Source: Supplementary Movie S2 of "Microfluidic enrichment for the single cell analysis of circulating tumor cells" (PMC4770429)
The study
The authors build a transparent PDMS-on-glass device meant to pick single tumour cells out of a mixed suspension. Cells flow along a curved main channel, confined to its outer side by a viscous sheath buffer. Ten small chambers with weir structures line the outer curve, each joined to its own control line, which is at atmospheric pressure when off and can apply positive pressure when on.

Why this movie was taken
The text cites it where it describes operating the device to release a held cell, using the main flow, the outlet ports and a control line. The view is greyscale transmitted light, without fluorescent markers, of part of the curved channel and a few chambers. The nearby text concerns MCF-7 breast cancer cells spiked into white blood cells; the caption does not say which cell, or whether a bead, is shown. Frame rate, elapsed time and scale are not given; many frames are duplicates.

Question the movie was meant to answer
How do a cell at a chamber and the fluid around it behave while the flow and control pressure are operated?

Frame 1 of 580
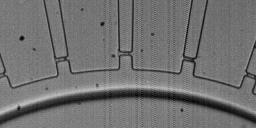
The system is a suspended cell, probably an MCF-7 breast cancer cell or a leukocyte (possibly a bead), handled purely by fluid forces. A non-adherent cell at this scale has negligible inertia, so it follows the local streamline and stops when the flow does. The viscous sheath takes up the inner part of the curve and keeps cells against the outer wall, where they pass the chamber mouths. With a control line at atmospheric pressure, some fluid should leak from the higher-pressure channel over the weir, drawing a cell in. The shallow weir gap passes fluid but stops a cell, whose nucleus and cortex resist squeezing through. Positive control pressure should reverse this leak and push the cell out. The experiment probes whether that reversal releases a held cell intact.

At this moment no cell is recognisable in the chambers in view, and their weirs look unobstructed, so capture has not yet occurred here. The broad, soft light-and-dark band that runs parallel to the outer wall, about two chamber widths from it, is probably the refractive-index boundary between sample stream and sheath, not the channel's inner wall: companion Movie S1 shows the same kind of band near the outer wall, with the inner wall many times farther away. The sample is thus squeezed into a thin outer layer, and the band's smoothness would fit steady laminar flow. Specks also lie within the solid PDMS, so I would not count them as cells. One still frame cannot show whether fluid is moving.

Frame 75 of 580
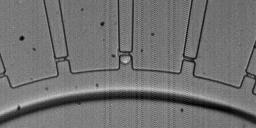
The cell has been carried in by the main stream and captured. It sweeps past the mouth of the upstream chamber without entering, meets the downstream corner of the next mouth and stops dead there, still half in the channel. It stays pinned on that corner for about ten frames, against roughly seventeen for the whole approach, then slides off it and up the chamber to the weir. At the corner the stream probably pushes it downstream while the leak draws it outward, and the corner blocks the first; the leak eventually wins. Crossing to the weir implies outward leakage into this control line, probably with the line at atmospheric pressure. The cell then stays put, so drag and the weir hold it without any need for adhesion.

The cell also acts as a plug. From the moment it reaches the mouth, the sheath boundary downstream of this chamber begins moving away from the outer wall, while upstream it barely moves. The outer stream there becomes a little under a tenth wider, as expected if sample fluid that had been leaving through this weir now stays in the channel. Simulations of other traps likewise show a trapped cell blocking the hole and diverting flow back to the main channel (PMC4661846). The change travels downstream as a front, separate from the short-lived kink that moved beside the arriving cell. The front is still advancing, so the main flow is running while the cell is held. Because the shift starts at this chamber and not the upstream one, that neighbour was probably drawing little fluid, which would explain the miss. Any flattening of the cell at the weir could be optical overlap.

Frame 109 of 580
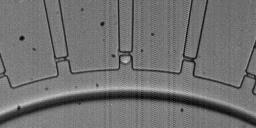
The captured cell simply stays held, and it keeps its control line throttled. It remains against the weir with no visible rolling or change in outline, and neither creeps into the control line nor slips back toward the channel. A soft cell under a steady load can slowly deform and be drawn into a gap, so its constant outline suggests that the pressure across it is too small to overcome its cortex and nucleus over this interval. A rigid bead would look the same, and the elapsed time is unknown.

The front in the sheath boundary finishes its journey downstream and passes out of view. Behind it the boundary does not return to its earlier place: downstream of the occupied chamber it stays farther from the outer wall than before capture, while upstream it is almost unmoved. That is what a lasting loss of leakage at this weir would produce, and not a passing disturbance relaxing. The travelling front shows that main flow continued for most of this interval, with the cell held against it in its recess. Once the front has gone, a steady boundary fits either constant laminar flow or a stopped stream. No other cell arrives to act as a tracer, and nothing yet indicates that control pressure has been applied.

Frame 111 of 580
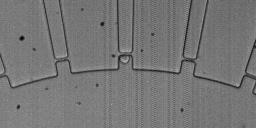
The channel has lost its two-stream layering while a cell is still held at the weir. The sheath boundary disappears in a single step, together with a slight change in focus at the weirs, so this is probably a cut in the recording that hides an unknown interval. Diffusion after a stopped flow would blur the boundary gradually if filmed continuously. During the gap the channel was probably flushed with one fluid, or the boundary mixed away or moved out of view. Its loss, with the walls intact, confirms that it was a fluid interface and not a wall.

The cell is probably the same one, kept by residual leakage into the control line or by the shelter of its recessed chamber, but the cut means its identity is assumed and not followed. Its rim is now more distinct against a duller interior, and it no longer appears to span the chamber, leaving a gap on the downstream side. Focus or a different surrounding refractive index could explain both, so I would not infer shrinkage, swelling or damage. With the boundary gone, the only sign of how much fluid this weir draws has gone too. Nothing shows release yet, or whether fluid is now moving.

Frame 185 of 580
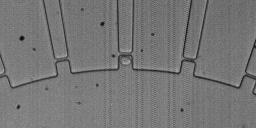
The cell has begun to come off the weir, so the force holding it has weakened or reversed. It sits unchanged for most of the interval, then shifts slightly only in about the last fifth, moving roughly a sixth of its diameter toward the channel and a little toward the downstream side of the chamber. The likeliest cause is that this control line has gone from atmospheric to a slight positive pressure, pushing fluid back through the weir gap. A drop in channel pressure could do the same, and the frames do not show which. The movement is far too small to call release.

As it loosens, the cell's channel-facing outline changes from a rounded cap to a broader, flatter end, so it is probably turning as well as moving, with relaxation of a lightly pressed cell also possible. Its weir-facing rim still overlaps the weir's edge, so whether the cell was ever flattened there cannot be judged yet. The prompt detachment, with no visible tether, suggests little adhesion. The neighbouring chambers remain empty, and no tracer reveals the main flow.

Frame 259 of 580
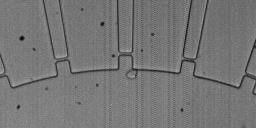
The cell is released from its chamber by a gentle, sustained reversal of flow. It leaves the weir and travels steadily to the mouth, so fluid is probably entering through the weir gap behind it and pushing it like a loose plug. Simply losing the holding force would not drive such continued outward travel. Positive pressure in this control line is the likeliest source, though a lowered channel pressure remains possible.

The cell moves almost straight outward while inside, then veers downstream once it meets the channel, with its sideways motion quickening as it rounds the downstream corner. It now acts as a tracer: fluid at the mouth is moving downstream, either as slow main flow or as expelled fluid heading for an open outlet.

The cell stays compact, with no trailing tether or visible fragments, so weak adhesion and gross integrity are supported, but not viability. Its slightly uneven, changing outline favours a cell over a smooth bead and may reflect rolling.

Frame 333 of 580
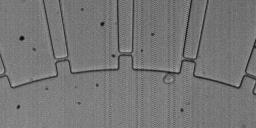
The released cell is now being carried slowly downstream by a sustained flow in the main channel. It covers about three and a half of its own diameters along the outer wall, reaching the approach to the next chamber. It speeds up, nearly doubling its pace as it leaves the shelter of the mouth, then holds that pace. Even so it moves more than ten times slower per frame than when it arrived, so the main flow is probably now much weaker, if the frame rate is the same on both sides of the cut. Continued motion this far from its own chamber favours slow main flow over a brief expulsion puff, although control-line fluid draining toward an open outlet could also sustain it.

The cell stays against or very close to the wall, where laminar flow is slowest, so the release was probably too gentle to push it across many streamlines. Its lumpy outline and brighter interior turn steadily in one sense, with the channel-facing side going forward. That is the tumbling expected when shear moves its channel-facing side faster than its wall-facing side. No adhesion is needed for this, and the lack of pauses or a trailing tether argues against strong sticking. The irregular shape further favours a cell over a bead. It remains intact in outline and has not yet entered the next chamber.

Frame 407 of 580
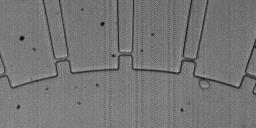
The released cell bypasses the next chamber instead of being recaptured. It crosses the mouth almost level, follows the outer wall past the downstream corner and continues beyond it. Fluid leakage over this weir is therefore probably too weak to draw the cell in, unlike at its original chamber. A strong outward jet is also unlikely, because the cell is not pushed toward mid-channel. The simplest guess is that this control line's pressure roughly balances the channel's, although a blocked line would look similar.

The cell covers about three and a half of its diameters, perhaps slowing slightly across the mouth, where the local widening could slow near-wall flow. Passing a second chamber strengthens the case for sustained main flow over a brief puff from the first. The cell's outline alternates between elongated and rounder, and its bright interior shifts, consistent with continued tumbling; mild deformation could contribute. It clears the corner without sticking or visibly breaking up.

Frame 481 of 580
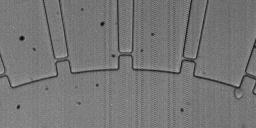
The released cell is still being carried passively by slow near-wall flow, and reaches the upstream corner of the next chamber's mouth. It covers a little over three of its diameters at an almost constant pace, similar to the previous interval. A single expulsion puff would die away in this viscous setting, so the main flow, or a steady supply from control lines, must still be driving it.

The cell hugs the wall throughout. Its outline goes from rounded to teardrop-shaped, back to rounder, and finally elongates across the channel with its narrower end toward the wall. A non-spherical cell flipping in wall shear would probably look like this. A protruding bleb or brief, weak wall contact could contribute, but the lack of any stall argues against firm adhesion. No pieces visibly separate, so gross integrity is retained, though viability remains untested. The cell has not turned into this mouth, so whether this control line draws fluid is still open.

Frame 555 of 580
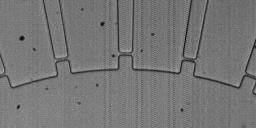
The released cell bypasses a second downstream chamber and leaves the field, completing the visible sequence of capture, holding and release. It slows by about a third as it crosses the mouth, then picks up again as it rounds the downstream corner along the outer wall, and is gone from view before the interval ends. The milder slowing at the previous mouth had the same look, so near-wall flow probably weakens where the channel locally widens. It never turns toward the weir, which settles the question left open earlier: any leak into this control line is too weak to capture a cell here. No strong outward jet is evident either, so this line, like the previous one, is probably near pressure balance with the channel, or blocked.

The cell changes from teardrop-shaped to lobed and then flattened along the flow, its long axis still turning with the channel-facing side forward, as in continued tumbling; some deformation may contribute. It clears the corner without stalling or leaving visible fragments, so gross integrity lasts as far as we can follow it. The chambers in view stay empty. With the tracer gone, continuing flow, arrival at an outlet and cell viability are all unproven.

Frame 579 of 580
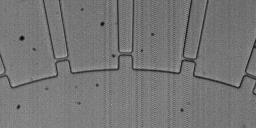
The system does not visibly change: the released cell has gone, and the channel and chambers in view stay empty to the end. The cell does not drift back into view, so there is no sign of a flow reversal strong enough to return it over this short interval. That fits continued downstream flow, but a stopped stream would look the same, because no new cell arrives as a tracer and the specks in the channel area stay fixed, so they are not carried by fluid.

The chamber that held the cell is clear, with no recognisable remnant at its weir. This supports the earlier reading that fluid forces, rather than firm adhesion, held the cell, and that it left without obvious fragmentation. The sheath boundary has not reappeared, so two-stream layering has not visibly been restored. The movie therefore demonstrates capture and release, but leaves the cell's identity, its viability and its recovery at an outlet untested.

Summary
A suspended cell is caught and freed by fluid forces alone. Times are frame numbers, because elapsed time is unknown. At frame 1 the chambers are empty and a smooth sheath boundary follows the outer wall. The stream carries a cell past one chamber (from frame 18), pins it on the downstream corner of the next mouth (frames 35–44), and by frame 50 it has slid up to the weir. Fluid probably leaks over the weir into the vented control line, pressing the cell against a gap too shallow for its nucleus and cortex. As the cell plugs the mouth and then the weir, the sheath boundary downstream moves lastingly away from the outer wall, with the change travelling out of view by about frame 95. By frame 111 the boundary has vanished in one step, probably across a cut in the recording. From about frame 170 the cell shifts off the weir, and by frame 259 it has reached the mouth, probably pushed by reversed flow from its control line. Slow near-wall flow then carries it downstream, tumbling, past two more chambers (frames 333–481 and beyond). It has left the view by frame 555, and the chambers are still empty at frame 579.

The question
The movie answers this partly. The cell's behaviour is clear: it is captured by frame 50, held until about frame 170 (assuming it is the same cell across the cut), released between frames 185 and 259, and carried downstream until it leaves before frame 555. Before the cut, the fluid's behaviour can be partly seen: the boundary shift begins at the occupied chamber and leaves the upstream side almost unmoved, so the empty weir was drawing off fluid and the cell largely stopped it, while the main flow kept running. Companion Movie S1 shows the same one-sided shift each time a chamber fills. After the cut the cell is the only tracer. Its outward travel implies flow from the chamber, and its drift past two chambers, more than ten times slower per frame than its arrival, implies weak, sustained channel flow with little leakage there. The pressures, valve timing and outlet state are never shown, so control-line pressure cannot be separated from a drop in channel pressure. Cell identity, viability and recovery are untested.

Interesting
1. The held cell throttles its own control line, yet shows no visible creep through the weir (frames 50–109). The outer stream downstream becomes a little under a tenth wider and stays so. I am fairly confident of the plugging, less so why the cell does not creep: its cortex and nucleus may resist the load, or the load may be small. A dyed sample stream would measure the residual leak; stepped pressures, with and without latrunculin to weaken actin and with rigid beads as controls, would test the mechanics.

2. The drifting cell is lobed or teardrop-shaped, and its long axis turns repeatedly with the channel-facing side forward (frames 262–507), as wall shear would drive. It may be a non-spherical cell, a blebbing cell or two joined cells. I am confident of the tumbling and moderately sure the shape is irregular, but unsure why. High-speed imaging with membrane and nuclear dyes would distinguish these; blebbistatin would test for myosin-driven blebs.

3. The cell detaches without a visible tether and drifts along the wall without stalling (frames 185–481). This suggests little adhesion, perhaps because contact was brief or the surface passivated. Confidence is moderate for weak adhesion, low for the reason. Release pressure could be measured against holding time on bare, passivated and fibronectin-coated surfaces, with and without integrin-blocking antibodies.

